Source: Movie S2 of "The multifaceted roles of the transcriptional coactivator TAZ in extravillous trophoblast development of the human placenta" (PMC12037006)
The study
The authors ask what the HIPPO-pathway transcriptional coactivator TAZ (gene WWTR1) does in the development of extravillous trophoblasts (EVTs), the invasive cells of the human placenta. They lower or block TAZ in several trophoblast culture models.

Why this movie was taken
It is the TAZ-knockdown half of a pair; Movie S1 shows cells given non-targeting control siRNA. Trophoblast stem cells (TSCs) derived from first-trimester placenta were grown in 2D on fibronectin, differentiated towards EVTs by removing the WNT activator CHIR99021, and treated with TAZ siRNAs. Single panel, greyscale transmitted light (it looks like phase contrast; the paper does not say), with no fluorescent marker mentioned. Filming on a Lionheart FX automated microscope began after day 3 of differentiation and lasted 49 h. The printed clock runs from 0:00 to 49:00 (hours:minutes); about 99 distinct frames suggests roughly 30 min between frames (inferred). Scale bar 1000 µm.

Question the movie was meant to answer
How do the shape, movement and arrangement of TAZ siRNA-treated TSCs change, if at all, during these two days of EVT differentiation?

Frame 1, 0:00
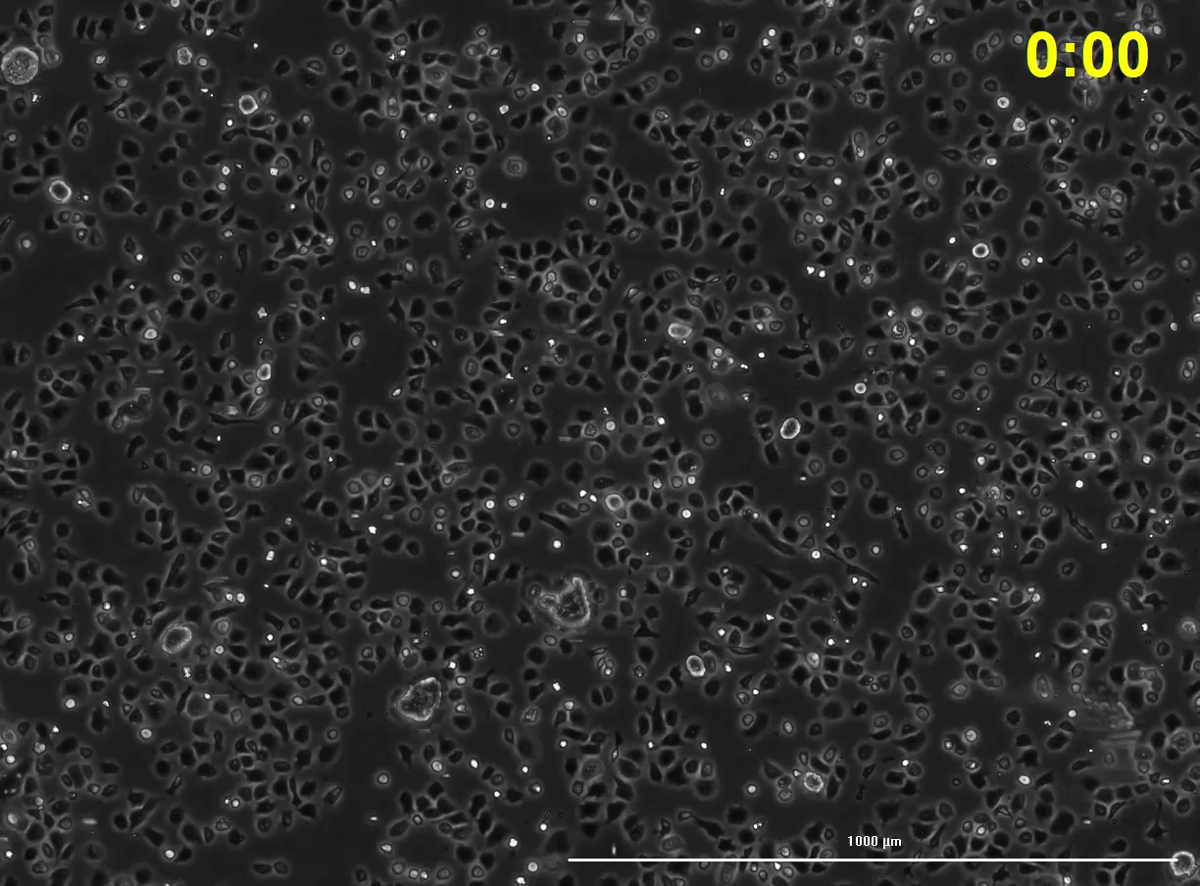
These trophoblast stem cells (TSCs) stand in for the proliferative cytotrophoblasts of the early placenta. In the placenta, cells at the tips of anchoring villi stop cycling, loosen their epithelial contacts and become extravillous trophoblasts (EVTs), which migrate into the uterine wall and remodel its arteries. Removing CHIR99021 withdraws the WNT activation that helps hold TSCs in the stem state, while fibronectin offers integrins a matrix to spread and crawl on. TAZ shuttles between cytoplasm and nucleus: when HIPPO kinases are inactive it enters the nucleus and works with TEAD factors, in many cells driving genes for adhesion, cytoskeleton and motility. The siRNA tests whether these cells need TAZ to become elongated and motile; transmitted light shows their form, not how far TAZ has fallen.

After three days of differentiation, the population still looks largely epithelial. Most cells are compact and polygonal or rounded, touching neighbours in small islands and short chains, with bare matrix over roughly a fifth of the field. Only a few are spindle-shaped. Cells given control siRNA (Movie S1) look much the same at this time, slightly more crowded but just as compact, so the scarcity of EVT-like elongation here is not a sign of TAZ loss. Scattered bright, round cells are poorly spread and could be dividing, detaching or dying; the few large, granular bodies are probably cell clumps or degenerating cells.

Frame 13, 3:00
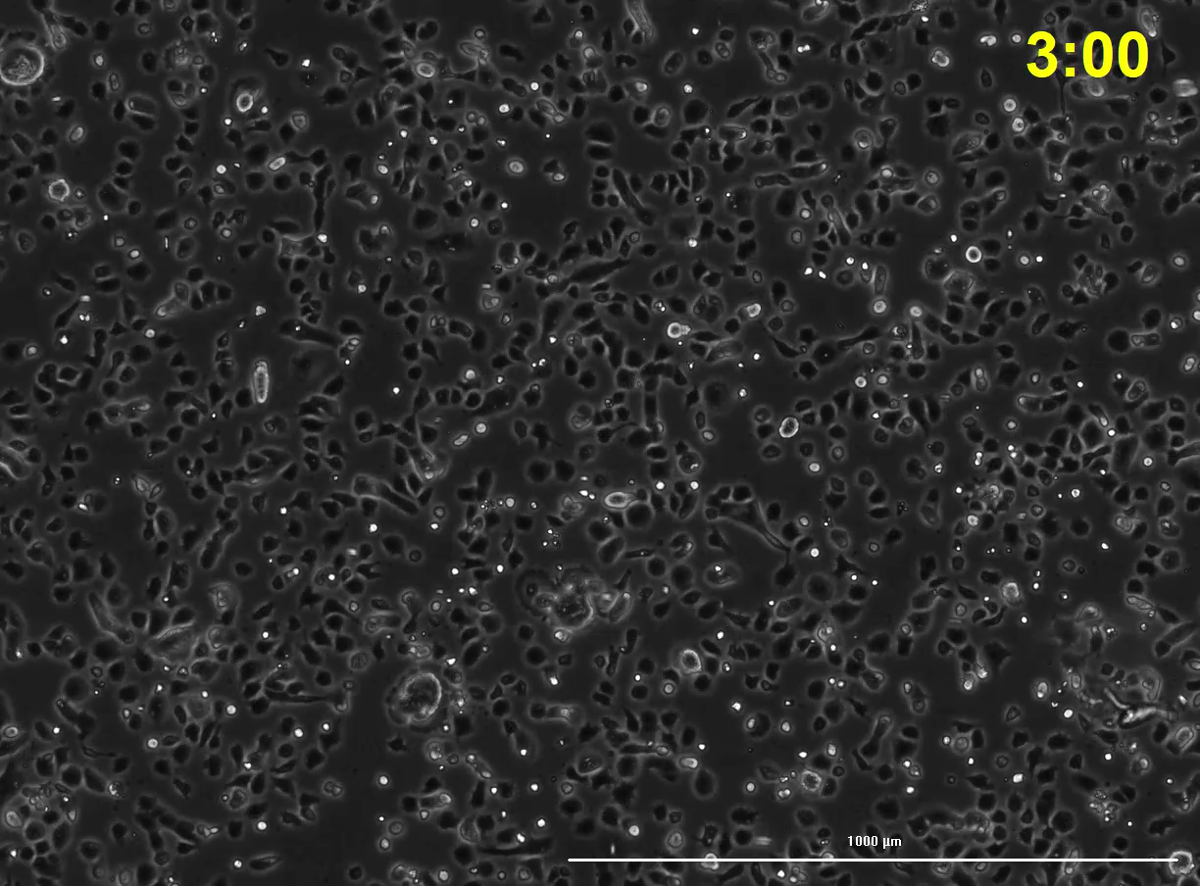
A minority of the trophoblasts are now polarising and stretching along the fibronectin, so TAZ siRNA has not abolished elongation or movement. From about 1:30, long cells and narrow, aligned groups become more common between the islands, and they persist to 3:00, while many neighbours stay compact and in contact. Cells shift and regroup locally, yet the bare spaces are not filled, so this is rearrangement rather than a spreading sheet.

Shape change within hours probably reflects actin-driven protrusion and new integrin adhesions at the cell ends, with actomyosin pulling the body narrow. Residual TAZ, or its paralogue YAP, could still support this. It could be early EVT-like behaviour, or simply respreading after handling or a medium change before filming; shape alone cannot separate these.

The granular mass near the centre loosens and flattens, with cell-like lobes along its edge, which favours a clump containing attached, living cells over purely degenerating material. The small bright, round bodies remain, and their fate is still unclear.

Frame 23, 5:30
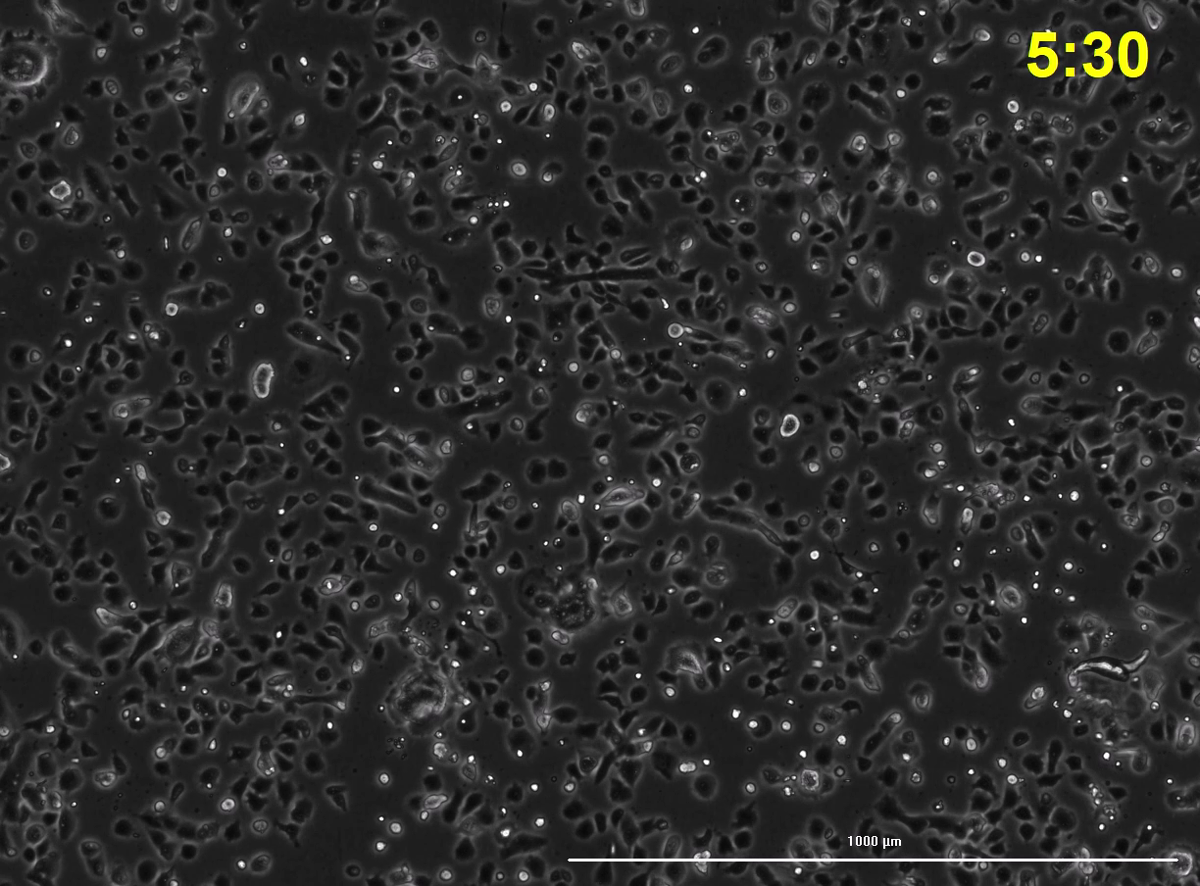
The trophoblasts keep remodelling shape and contacts without moving off as a population. Elongated cells remain a minority, but more of them now lie end to end or side by side. The narrow bundle in the upper middle persists from about 3:30, and by 5:00–5:30 cells of the right-hand island form a curved strand bordering bare matrix. Such strands suggest that cells polarise while keeping neighbour contacts, probably pulling on one another through cadherin junctions, rather than dispersing singly. One isolated cell extends a long, thin process around 4:00–4:30, then shortens it, so protrusion is dynamic but not always productive.

Several thick, bright-rimmed bodies, including the large round one at lower left, become flatter and less refractile, which fits living clumps or cells respreading on fibronectin. By contrast, many small bright bodies stay put for 2.5 h, longer than mitotic rounding usually lasts; these are more likely dead or unattached. Without the control, none of this can yet be assigned to TAZ loss.

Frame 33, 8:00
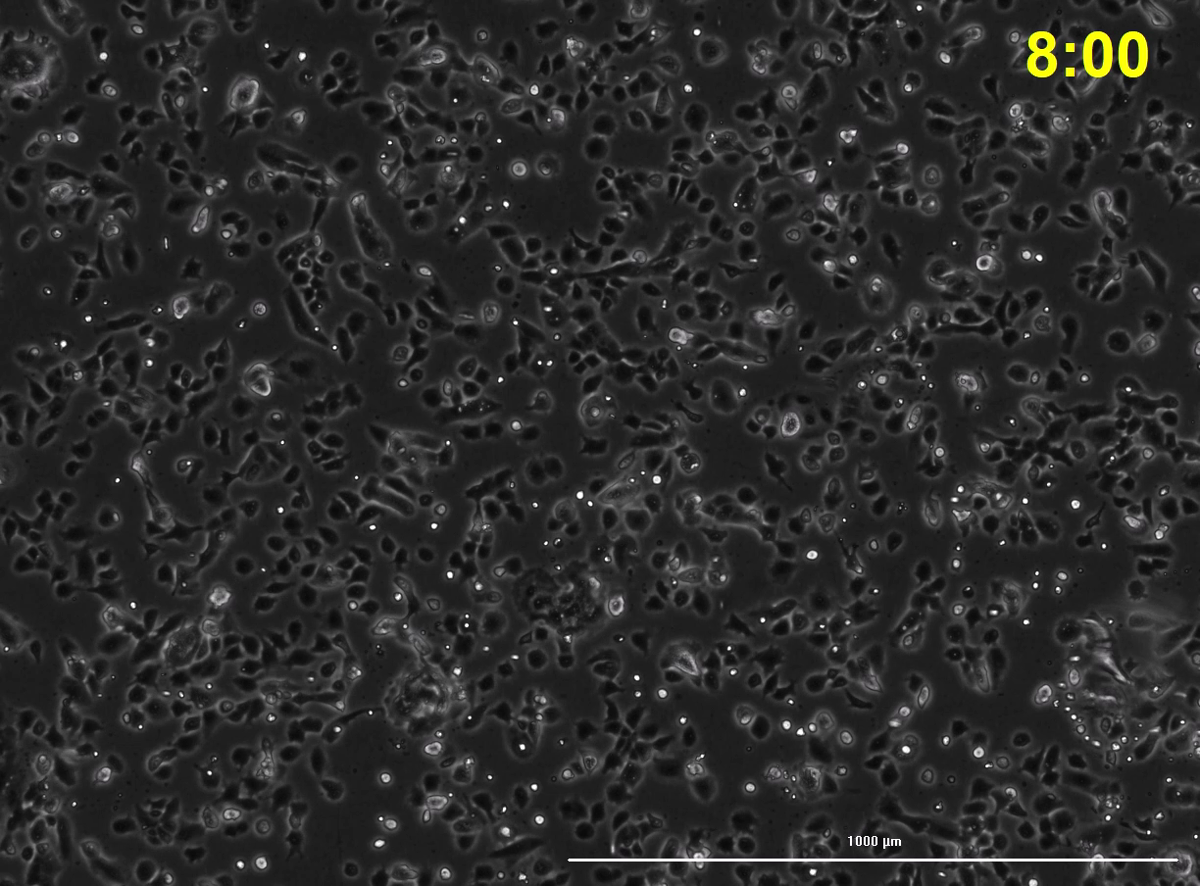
The trophoblasts keep exchanging one shape for another, so elongation is still reversible rather than a committed switch to EVT form. Beside the right-hand island, a long cell that stayed stretched until about 6:30 shortens by 7:00 and is compact and rounded at 8:00, while a small cell below the island sends out thin processes by 7:30–8:00. Such turnover fits protrusions whose adhesions fail to mature, letting actomyosin pull the cell back; whether low TAZ contributes is a guess from this movie.

Contacts are equally plastic. The upper-middle bundle becomes looser and less distinct, whereas the right-hand island keeps its branching chains and elongated cells still border a small compact group at upper left. Bare matrix remains open.

In the lower-right mass, the bright ridge bends, fades and returns, and at 8:00 is a fanned, blurred streak, probably a loosely attached fold of a multilayered clump that moves in the medium. Many small bright bodies persist, further weakening mitosis as their main explanation.

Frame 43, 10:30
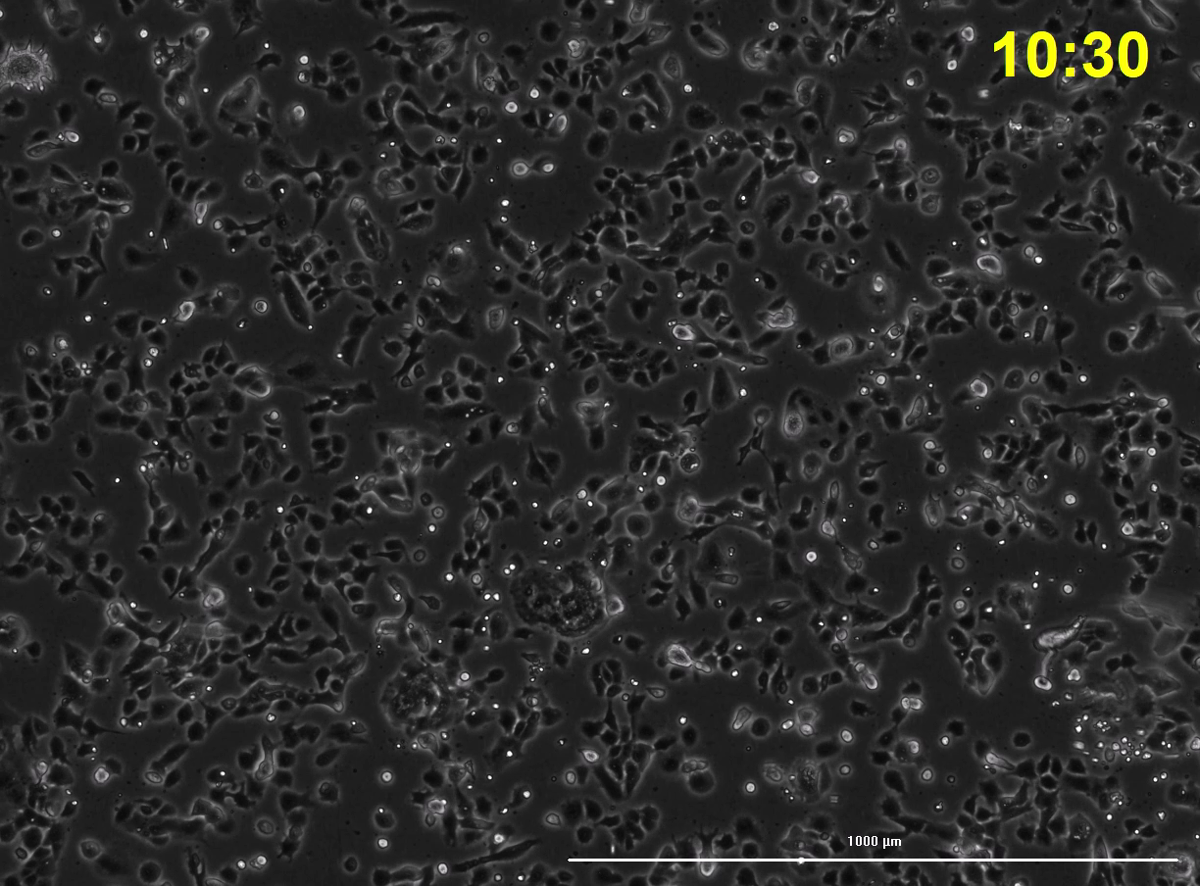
The trophoblasts are increasingly linking into strands, with more stretched cells among them, while still holding on to neighbours. Left of the right-hand island, a compact upright group lengthens from about 9:00 into a curved, multicellular chain that lasts to 10:30. Nearby, a small cell stretches by 8:30 and remains long and thin, so some elongation now lasts at least two hours. Junctions that transmit actomyosin pull along the group probably align these cells. The upper-middle bundle has largely given way to compact cells, so individual strands remain temporary, and open matrix persists.

The large clumps behave as living, adhesive bodies but in opposite ways. The central one, about 80 µm across at the start, keeps the flattened spread of about 150 µm it had reached by 8:00, and now shows many dark, round inclusions inside one smoother edge; these could be the nuclei of a multinucleate body or tightly packed cells. The upper-left clump loses its hold: its broad, thin skirt, still spread at 9:00, withdraws by 10:00 and leaves radial fibres, most likely retraction fibres, around a thick, bright body.

The lower-right ridge keeps bending as a mobile fold. Which of these behaviours reflects TAZ loss is not yet apparent.

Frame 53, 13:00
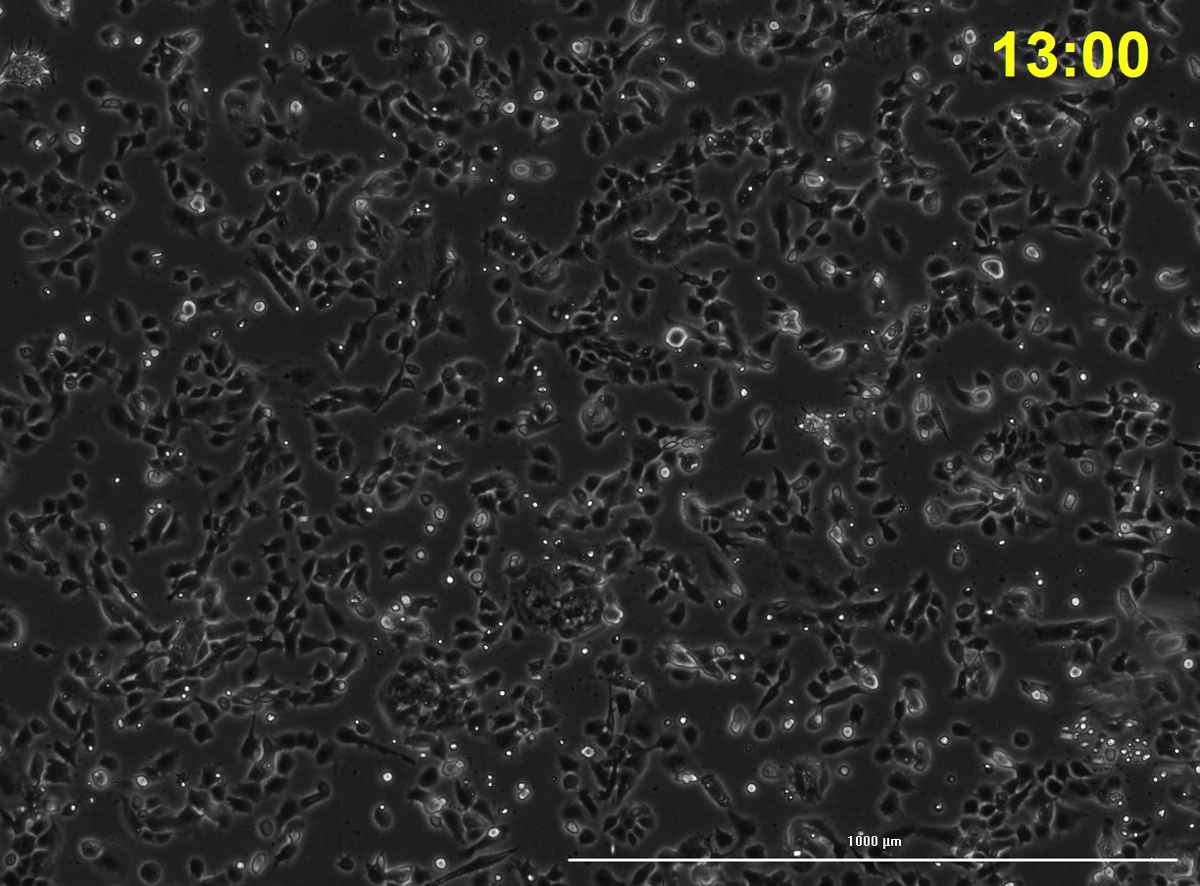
The trophoblasts are still elongating and realigning, and one large spread body collapses and appears to die. Left of the right-hand island, a bright-rimmed body has lain against a thin, flat sheet about 120 µm wide that holds at least five dark ovals, either nuclei in a shared cytoplasm or very flat, borderless cells. Between 11:00 and 11:30 the whole sheet shrinks onto the bright body within one frame interval, and by 12:00 it is a cluster of bright blebs. Such sudden contraction and fragmentation fits apoptosis, in which caspase-activated actomyosin drives blebbing; if the sheet shared one cytoplasm, all its nuclei would be lost together. One such death says nothing about whether TAZ loss lowers survival.

Near the lower-right mass, cells flatten and stretch into a long, side-by-side bundle by 12:00–12:30. The bright fold beside them blurs at 11:00 and is gone from its place by 11:30, when a bright blurred body lies farther down, so it probably detached and drifted. The curved chain to the left loosens by 12:30 into short, roughly parallel spindle-shaped cells: some neighbour contacts open while polarity remains, closer to EVT behaviour but still local.

The central clump's edge becomes ragged again. Open matrix persists.

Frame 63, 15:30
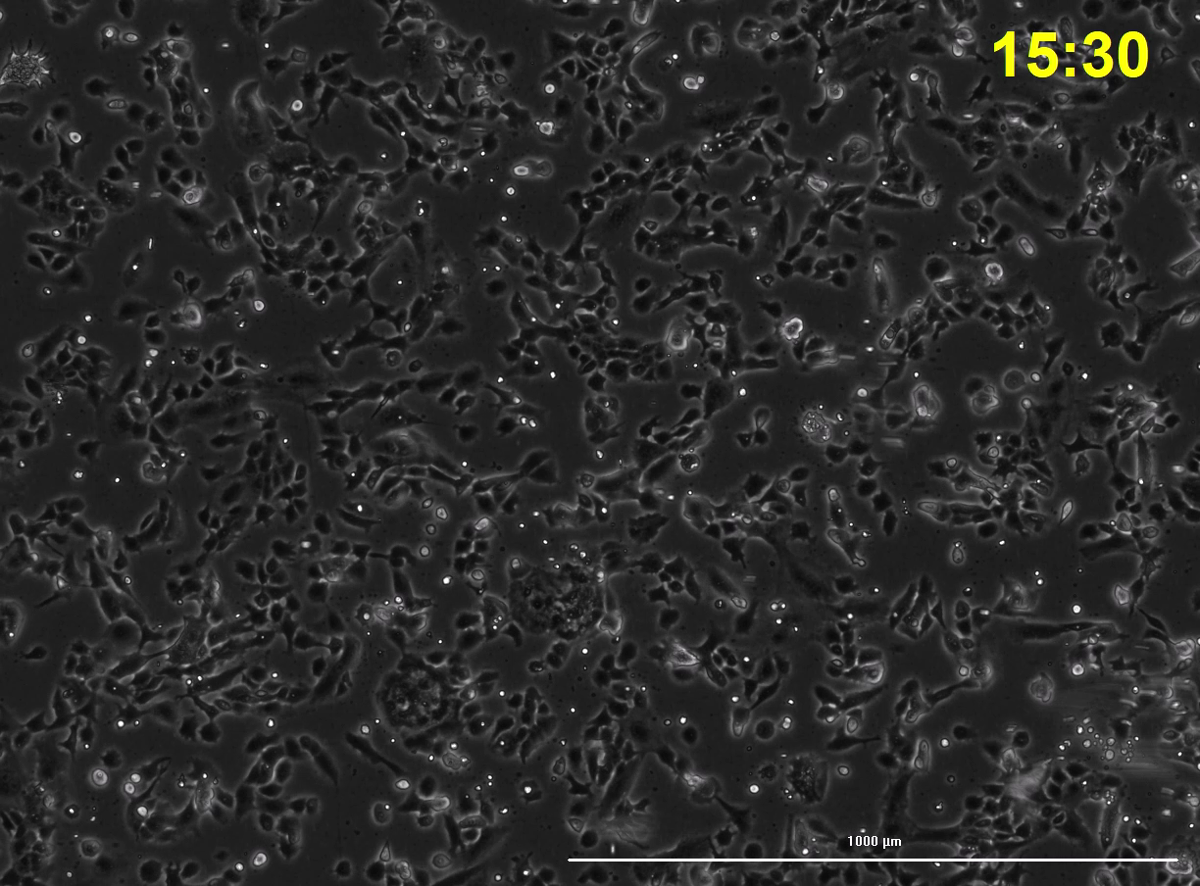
The trophoblasts are joining up into a loose network, keeping neighbour contacts while elongating rather than scattering as single cells. In the upper left and upper middle, longer strands now border open patches of matrix. Below the right-hand island, a compact group draws out a narrow arm by 14:30 that still reaches toward neighbours at 15:30. The side-by-side bundle near the lower-right mass also persists, becoming slimmer. Such links probably form when protrusions meet, build junctions and then carry tension. A star-shaped cell beside the island keeps several processes from about 13:00, showing protrusion without one dominant front.

The blebbed remains become a dimmer, granular ball by 15:00–15:30, consistent with late apoptosis and membrane leakage. A second bright cell near the lower-right mass turns larger and granular after 14:30; it could be dying, or starting to spread.

Smeared material still moves over the lower-right mass, although its bright fold is gone, so other layers there are also only loosely held. The network alone does not reveal an effect of TAZ loss.

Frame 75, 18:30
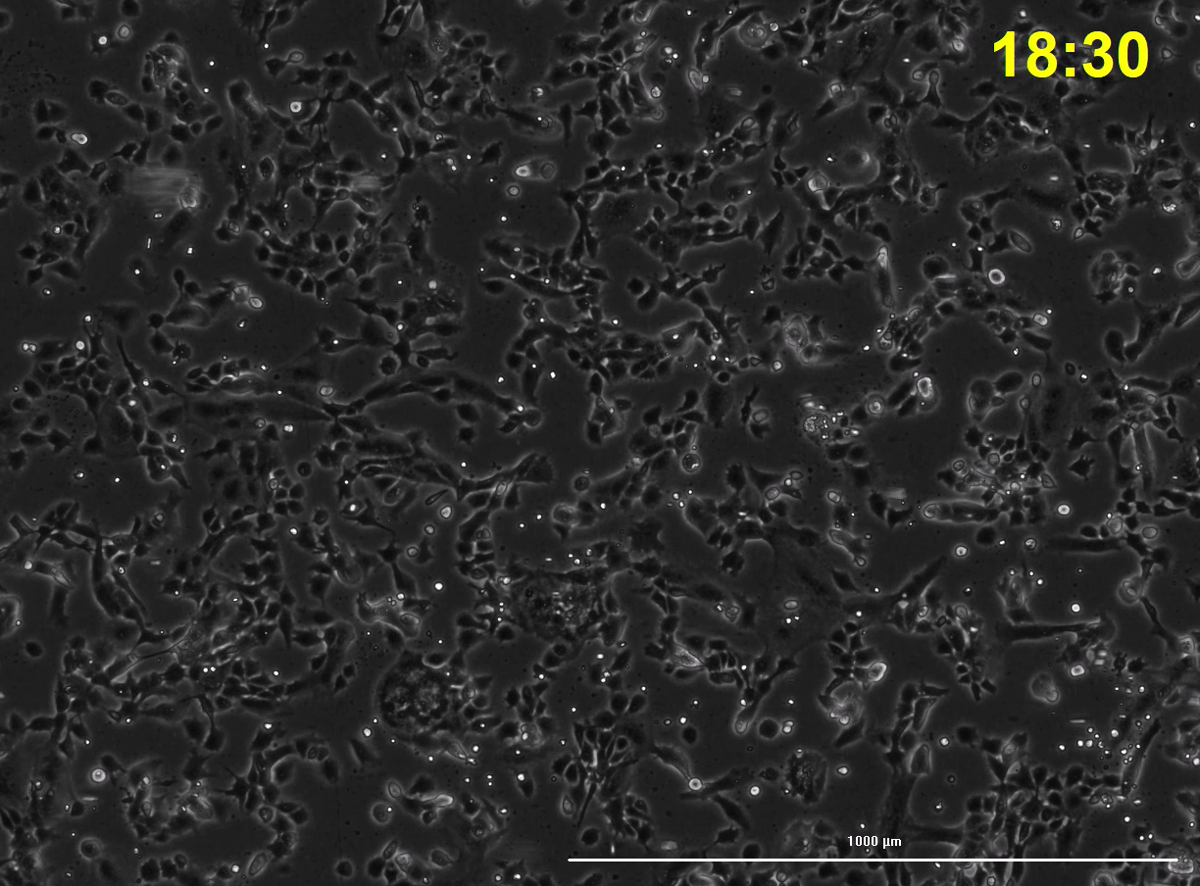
The trophoblasts are tightening their loose network into fewer, longer strands, but its links still break. In the left half, tapered cells have joined end to end by 17:00 into a branching cord that persists to 18:30, with clearer matrix along parts of it. Probably, contraction passed through cell–cell junctions gathers the cells while adhesions at strand ends resist. Elsewhere, the narrow arm below the right-hand island loses its connection by about 17:00, and that group becomes upright and compact. A neighbouring cell then extends a long, tapered process by 18:30, so protrusion continues as contacts fail.

The fringed upper-left clump smears at 18:00 and has left its site by 18:30, when a similar smear lies nearby; it has probably detached, making its fringe more likely retraction fibres. The central clump flattens again, with strands along its border. The blebbed cell separates into vesicles, strengthening the apoptosis reading, and no neighbour visibly clears them. Without the control, neither the cord nor the detachment can be assigned to TAZ loss.

